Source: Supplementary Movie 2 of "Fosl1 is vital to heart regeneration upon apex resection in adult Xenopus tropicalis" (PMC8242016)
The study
The authors cut off the tip (apex, about 14%) of the heart ventricle in adult male frogs about 6 months old, and follow the heart over the next weeks with histology, proliferation markers, gene expression and films of whole hearts.

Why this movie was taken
It is one of four films of whole hearts, from a sham-operated frog and from frogs at 7, 14 and 30 days post-resection. This one is the 7-day heart. The frog was anaesthetised on ice, the heart quickly taken out, cleaned to remove blood clot, placed in culture medium and filmed within 30 min under a Leica M205FA stereo microscope. No fluorescent marker or stain is described; colours appear to be those of the tissue itself. Single view. Scale bar 2 mm (printed). The legend says beating was captured within 20 s; the frame interval is not given and no clock is printed. The paper does not label the parts of the heart in the frames or say which way it is oriented.

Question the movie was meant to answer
How does the explanted heart move at this time after resection, how often, and do its different regions, including the injured end, move alike?

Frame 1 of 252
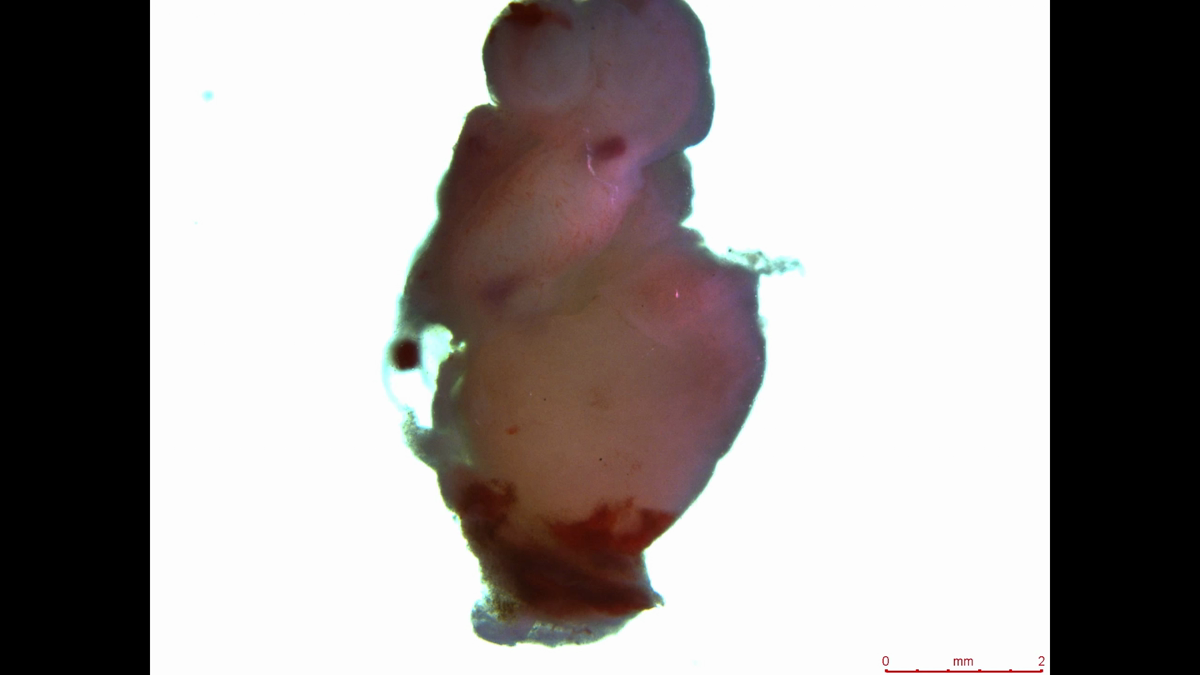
This is an adult frog heart seven days after its ventricular tip was cut off, removed from the body but able to beat on its own. In frogs, pacemaker cells in the sinus venosus fire spontaneously. The impulse crosses two atria, pauses at the atrioventricular junction, then spreads through the single, spongy ventricle, which ejects into a contractile conus arteriosus. Gap junctions pass the impulse between cardiomyocytes, so the beat needs no nerves, and the thin trabeculae can take oxygen from the medium for a while.

The broad, pale chamber is probably the ventricle, about 4 mm wide, and the oblique barrel above it probably the conus, which would make this a ventral view. The darker flanks and upper lobes may be atria and arterial trunk. The opposite, blunt end is probably the resected apex: dark red, blood-rich material caps it, with a ragged translucent fringe that could be clot, fibrin or early repair tissue. The pale ventricular wall suggests that little blood remains inside.

The film tests whether this end shortens with the rest of the ventricle or is merely pulled along, since clot or scar cannot contract. One still frame cannot show whether the ventricle is relaxed or contracting; this outline is the reference for what follows.

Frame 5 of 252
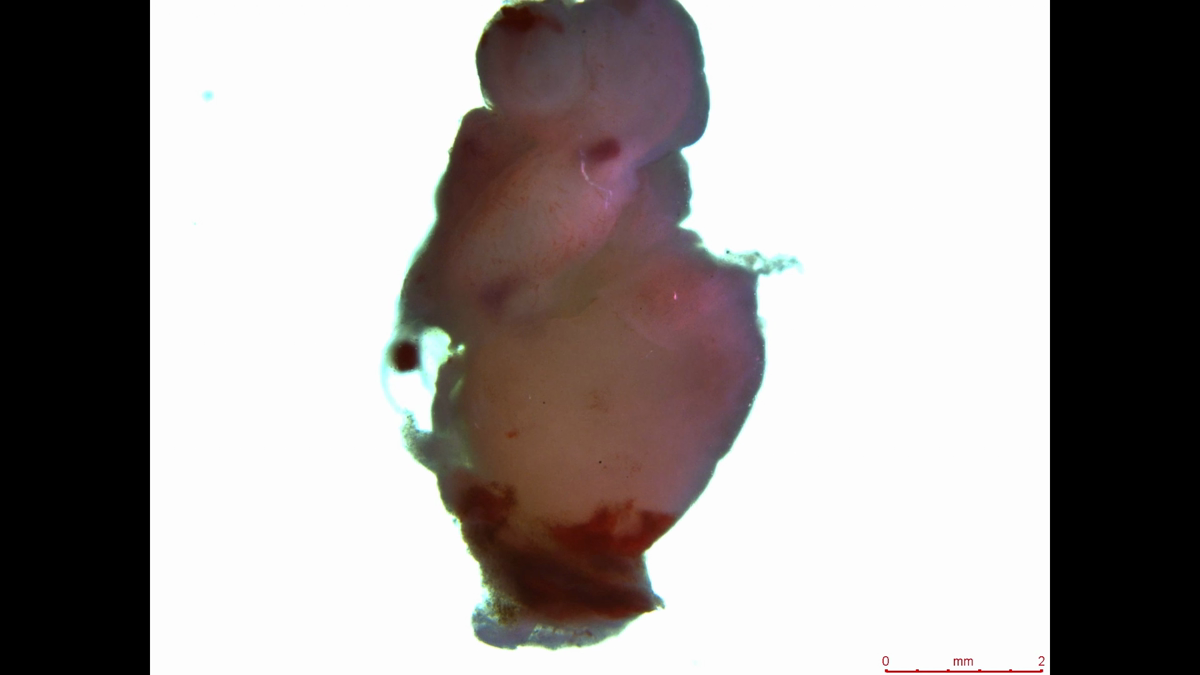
The outflow end of the heart is moving while the ventricle stays mechanically quiet. The dark spot at the top of the presumed conus first rises about 0.04 mm away from the cut end, then sinks again by about 0.07 mm, while it and the upper lobes shift together by just under 0.1 mm toward the conus's free flank. The conus barrel is longest at the top of this small lift and then gives back about 0.03 mm. This looks like the end of one small outflow movement: a lift of the arterial trunk followed by settling.

In frogs the conus has its own cardiac muscle, which contracts after the ventricle and relaxes more slowly, so this may be the tail of a beat that began before filming. Atrial muscle behind the conus, or elastic recoil of the trunk, could produce a similar small shift.

Marks on the ventricular wall keep their spacing to within 0.1%, and the ventricle and the blood-rich cap at the cut end move by only 0.01 to 0.04 mm. No ventricular beat is visible here, so this interval does not yet test whether the injured end can shorten.

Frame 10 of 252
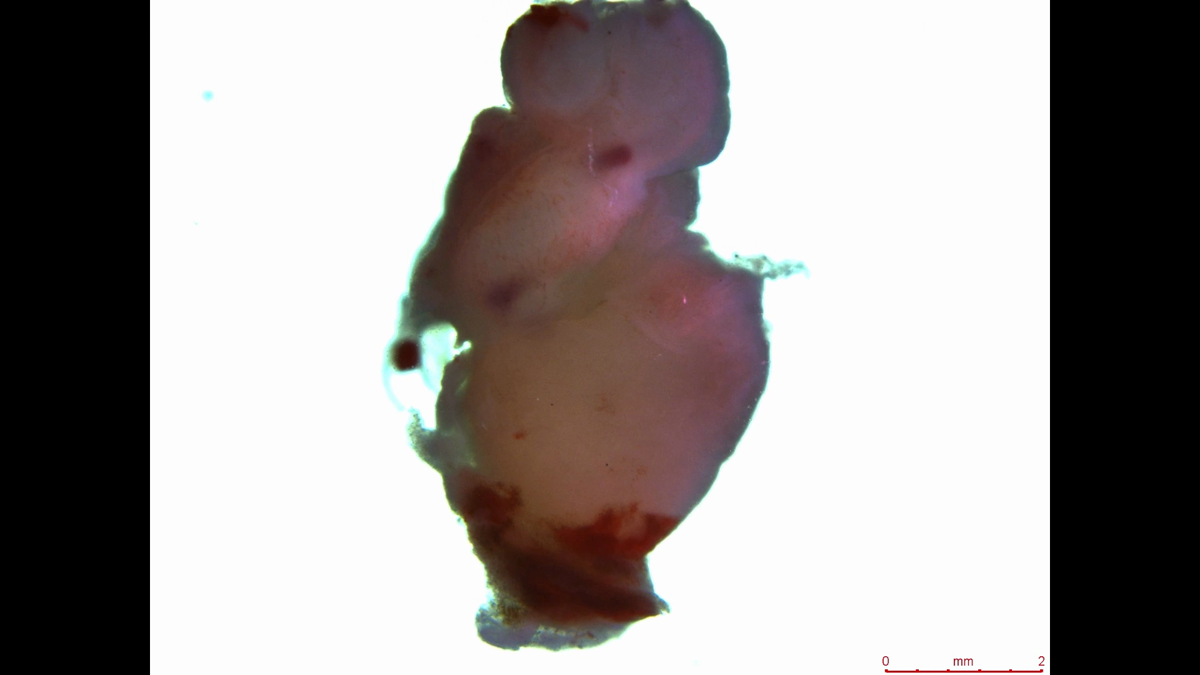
The outflow end of the heart makes a new, faster movement. The trunk lobes swing sideways toward the ventricle's more convex flank by about 0.25 mm and dip slightly toward the ventricle, while the conus turns with them and its barrel shortens by about 0.04 mm, or 2%. The speed suggests fresh muscle activation rather than the slow tail of a beat I proposed earlier, although only two new images fall in this interval, so the onset cannot be timed finely. The source is probably atrial muscle behind the conus, or the conus itself; the atrial flanks shift without clearly narrowing, so the movement alone cannot tell them apart.

The ventricle has not visibly contracted: marks across its wall stay the same distance apart to within 0.1%. Its wall follows in the same direction by about 0.1 mm near the base, and the blood-rich cap by only about 0.03 to 0.05 mm. That gradient fits a heart rocking from its outflow end, with a slack ventricle and the injured end carried passively; it says nothing yet about whether that end can contract.

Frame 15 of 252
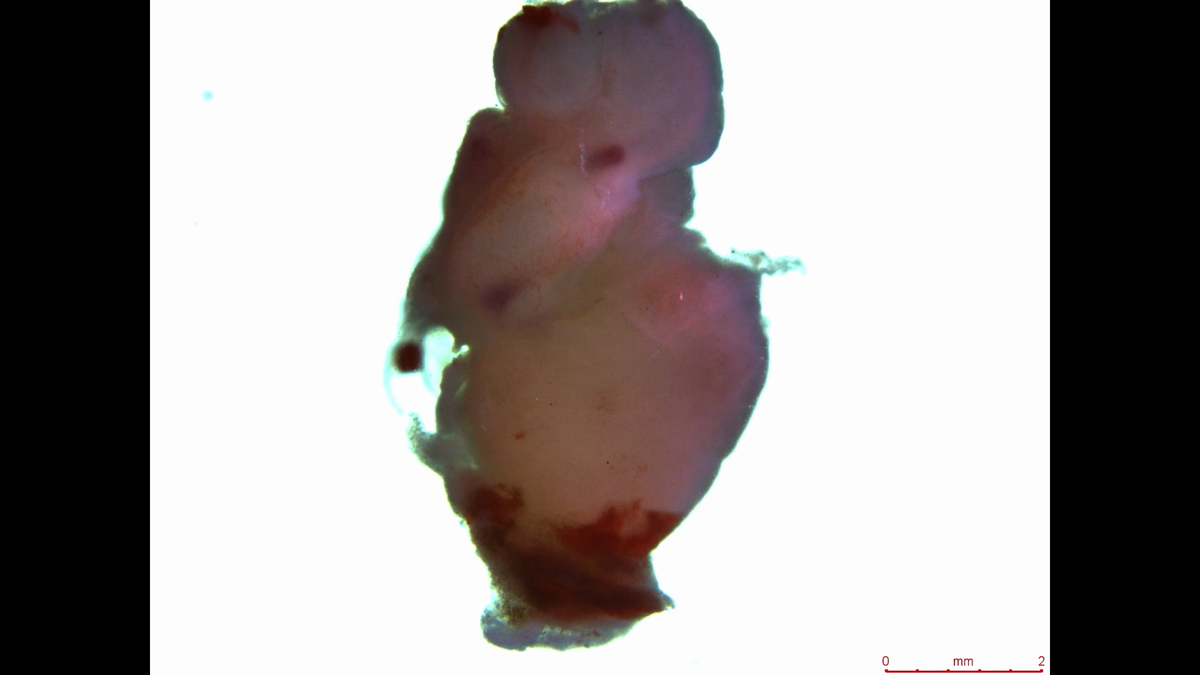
The outflow end has begun to swing back, so its excursion looks like one activation now partly relaxing or recoiling. The trunk lobes and upper conus return by about 0.1 mm toward the conus's free flank, roughly a third of their earlier swing, while the base of the conus moves half as far. The barrel does not clearly lengthen or widen, so elastic recoil of the trunk is as likely as conus relaxation.

The cut end moves the opposite way, by 0.05 to 0.1 mm toward the convex flank, and does so before the trunk returns. This modifies my earlier picture of a heart rocking only from its outflow end: the whole organ now tilts by one or two degrees about its middle. Weak tension in one ventricular flank could start such a tilt, but the ventricle keeps its width and length and the blood-rich cap keeps its shape. The injured end is therefore displaced without visibly shortening. The movement comes in steps, which may partly reflect repeated frames, so I would not time a beat from it.

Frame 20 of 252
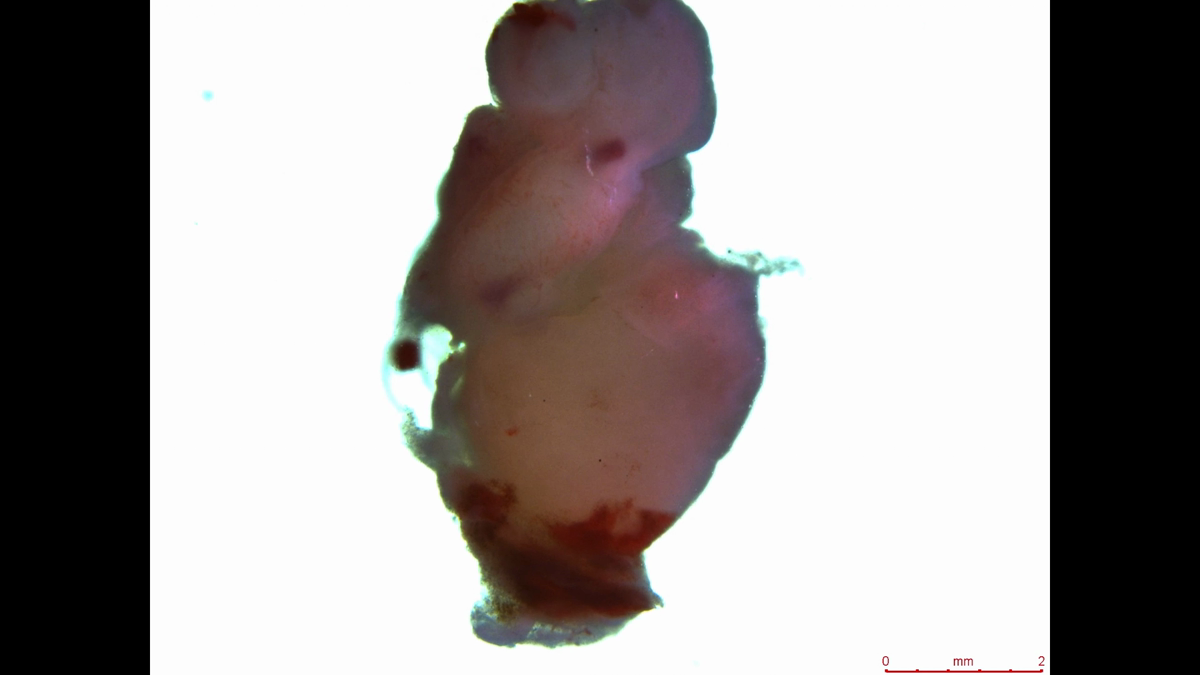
The heart keeps swinging back, and the conus may now be regaining length. The trunk lobes move about 0.1 mm further toward the conus's free flank, and the cut end reverses its earlier drift to go the same way by about 0.13 mm. The ventricular base moves only about half as far, so the organ bends slightly between its two ends instead of tilting as a rigid body.

Late in this interval the dark spot at the top of the conus moves away from the one at its base, by roughly 0.05 mm along the barrel. That is near the limit of measurement, but it fits conus muscle relaxing and favours its activation over purely elastic recoil of the trunk. Slight rolling of the barrel could look similar.

The ventricle shows no measurable narrowing or shortening, and flecks on its surface move with the blood-rich cap, which keeps its width. Unloading of the conus, or weak tension in one ventricular flank, could carry the injured end this way; its displacement is not evidence that it contracts.

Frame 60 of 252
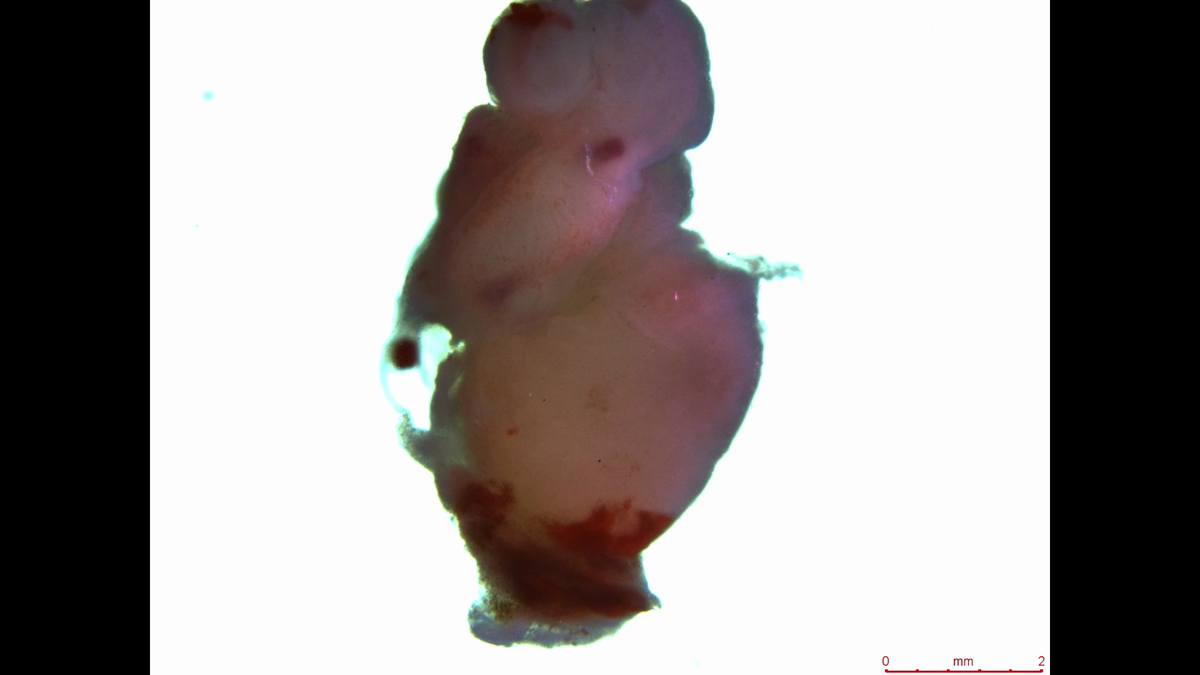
The ventricle contracts for the first time in the film, while the outflow end keeps a faster rhythm of its own. The trunk swings toward the convex flank every 19 to 20 frames, near 40 per minute if the 252 frames span 20 s. Through the first two of these cycles the ventricular wall stays slack: marks across it hold their spacing to within 0.3%. From about frame 35, some five frames after the second cycle has given way to a new swing, those marks draw together by 3%, the wall between conus base and mid-ventricle shortens by about 4%, and the wall darkens by about 4%, as thickening muscle would. The trunk then lifts by about 0.35 mm, more than twice the previous lift, and the conus barrel lengthens by about 0.12 mm as it is pulled out. The ventricle relaxes by about frame 58.

The swing therefore precedes the ventricular beat and also occurs without one, so it is probably atrial, with the conus as an alternative, and some impulses fail to reach or excite the ventricle. Rolling could add to the shifts, but hardly to the darkening.

The injured end behaves differently. On the convex side the blood-rich cap stays nearly still while the wall above is drawn toward the base, so the strip between them stretches by about 9%; the other side of the cap is hauled up by 0.2 mm, and the cap tilts. This fits passive tissue pulled by living muscle.

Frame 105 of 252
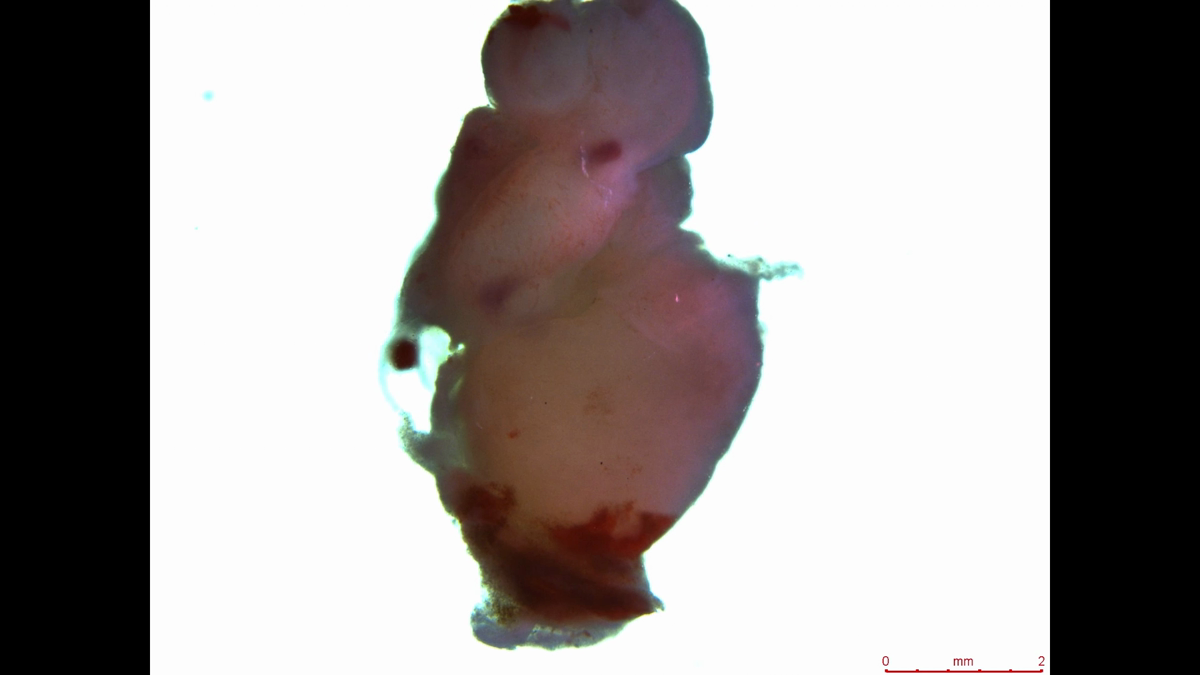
The ventricle contracts once while the outflow end cycles twice, so the pacemaker keeps firing but only every second impulse appears to produce a ventricular beat. The trunk swings toward the convex flank near frames 70 and 90. The first swing is followed within about five frames by ventricular contraction: marks across the wall draw together by 2.5%, the wall darkens, and the trunk lifts by about 0.3 mm with the conus barrel stretched by 0.1 mm. The second swing arrives while the ventricle is still partly shortened, and only a small lift of about 0.15 mm follows near frame 102, with the wall slack.

The ventricle stays shortened for roughly 15 to 20 frames, about as long as one outflow cycle. An impulse arriving then would probably find muscle still refractory, which would give this two-to-one pattern. Failure to conduct through the slow muscle of the atrioventricular canal is the other main possibility.

Between beats the wall marks return to the same spacing each time, so the muscle is neither swelling nor stiffening into contracture. At the cut end the cap swings about 0.15 to 0.2 mm with the trunk, on both kinds of cycle. Only with the ventricular beat does the strip of wall above its convex side stretch, by 8 to 9%, and the cap foreshorten; both fit towing and tilting.

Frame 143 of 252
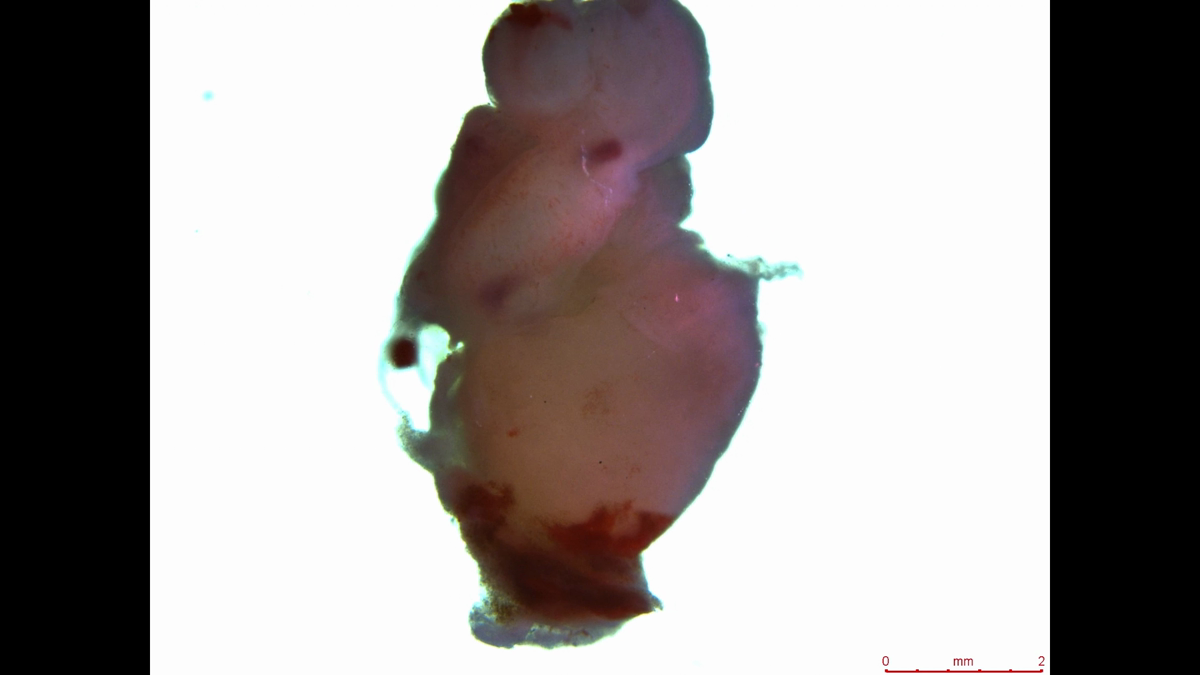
The heart keeps its two-to-one pattern. Two outflow cycles of about 19 frames contain one ventricular contraction, from about frame 113 to 133, and bring ventricle, conus and cut end back to within about 0.03 mm of where they were. Pacemaking is therefore steady, and the ventricle is answering regularly, but only every second time.

In the cycle with a beat, the trunk swings near frame 110, the wall marks draw together by just over 2%, the trunk lifts by about 0.3 mm, and the conus barrel is drawn out by about 0.12 mm. The next swing, near frame 130, comes as the ventricle is relaxing; the lift that follows is about half as large, and the wall shows no shortening. The barrel is short throughout each swing and long at each lift, so its shortening could be conus contraction or simply release from the pull of the lift.

The cap swings about 0.2 mm with both cycles and peaks in the same new image as the trunk. During the ventricular beat the strip of wall above its convex side stretches by about 8%, and the cap foreshortens by about 7% in area; it recovers fully and nothing visible is shed. A faint blood-tinted smudge in the mid-ventricular wall, about 0.07 square mm at the start, has spread to about 0.11, perhaps red cells worked along between the trabeculae.

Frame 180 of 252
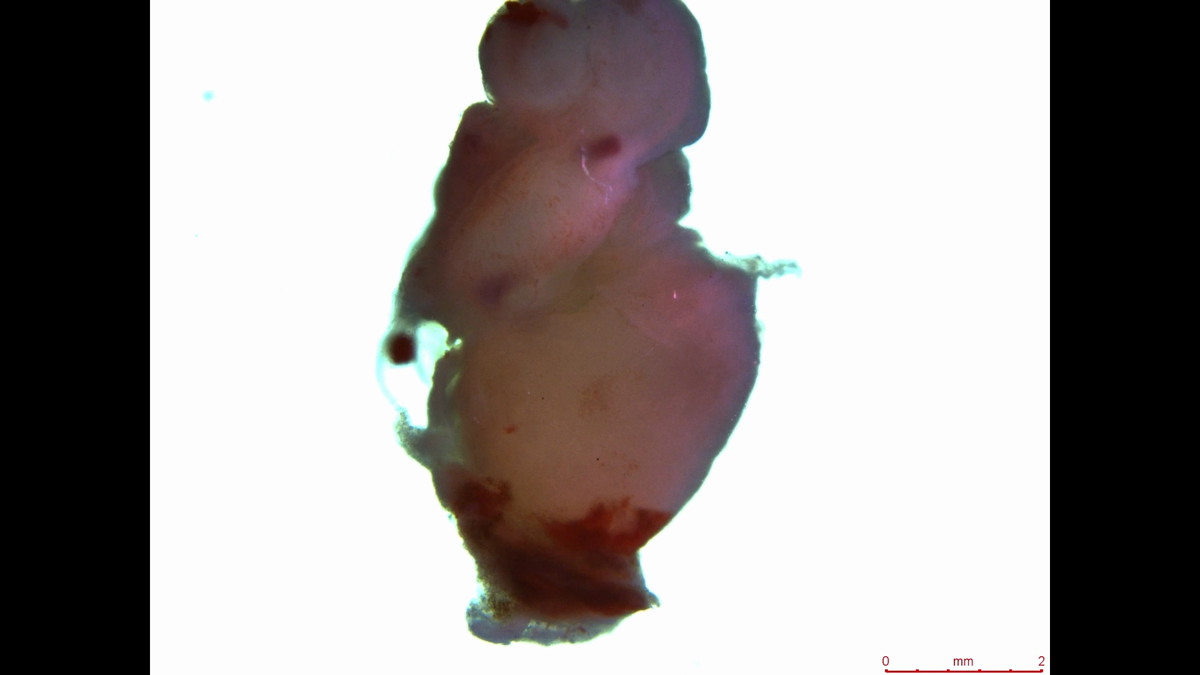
The isolated heart keeps its rhythm and is not visibly tiring. Two more outflow cycles carry one ventricular contraction, from about frame 150 to 170, and bring the heart back near the same phase, displaced by only about 0.05 mm.

The order is clear in this pair. The trunk swings toward the convex flank at frame 148; two to five frames later the ventricular marks begin to draw together, by just over 2% in all; the trunk then lifts by about 0.35 mm while the wall darkens by about 3% and the conus barrel is stretched by 0.13 mm. The barrel is short again as the next swing begins at frame 165, when the ventricle is only starting to relax. That swing produces no new ventricular shortening, and the lift after it is about 0.16 mm. The delay from swing to ventricular contraction fits an atrial impulse held up at the atrioventricular canal, a stretch of slow-conducting muscle in Xenopus (PMC3439475).

The cut end peaks in the same new image as the trunk or one later, so any lag is at the limit of the sampling. With the ventricular beat the cap's lower rim tilts toward the base, its convex side stays behind, and the strip of wall above that side stretches by about 9%. Passive towing remains the likeliest explanation; weak or late contraction in the muscle beneath cannot be excluded.

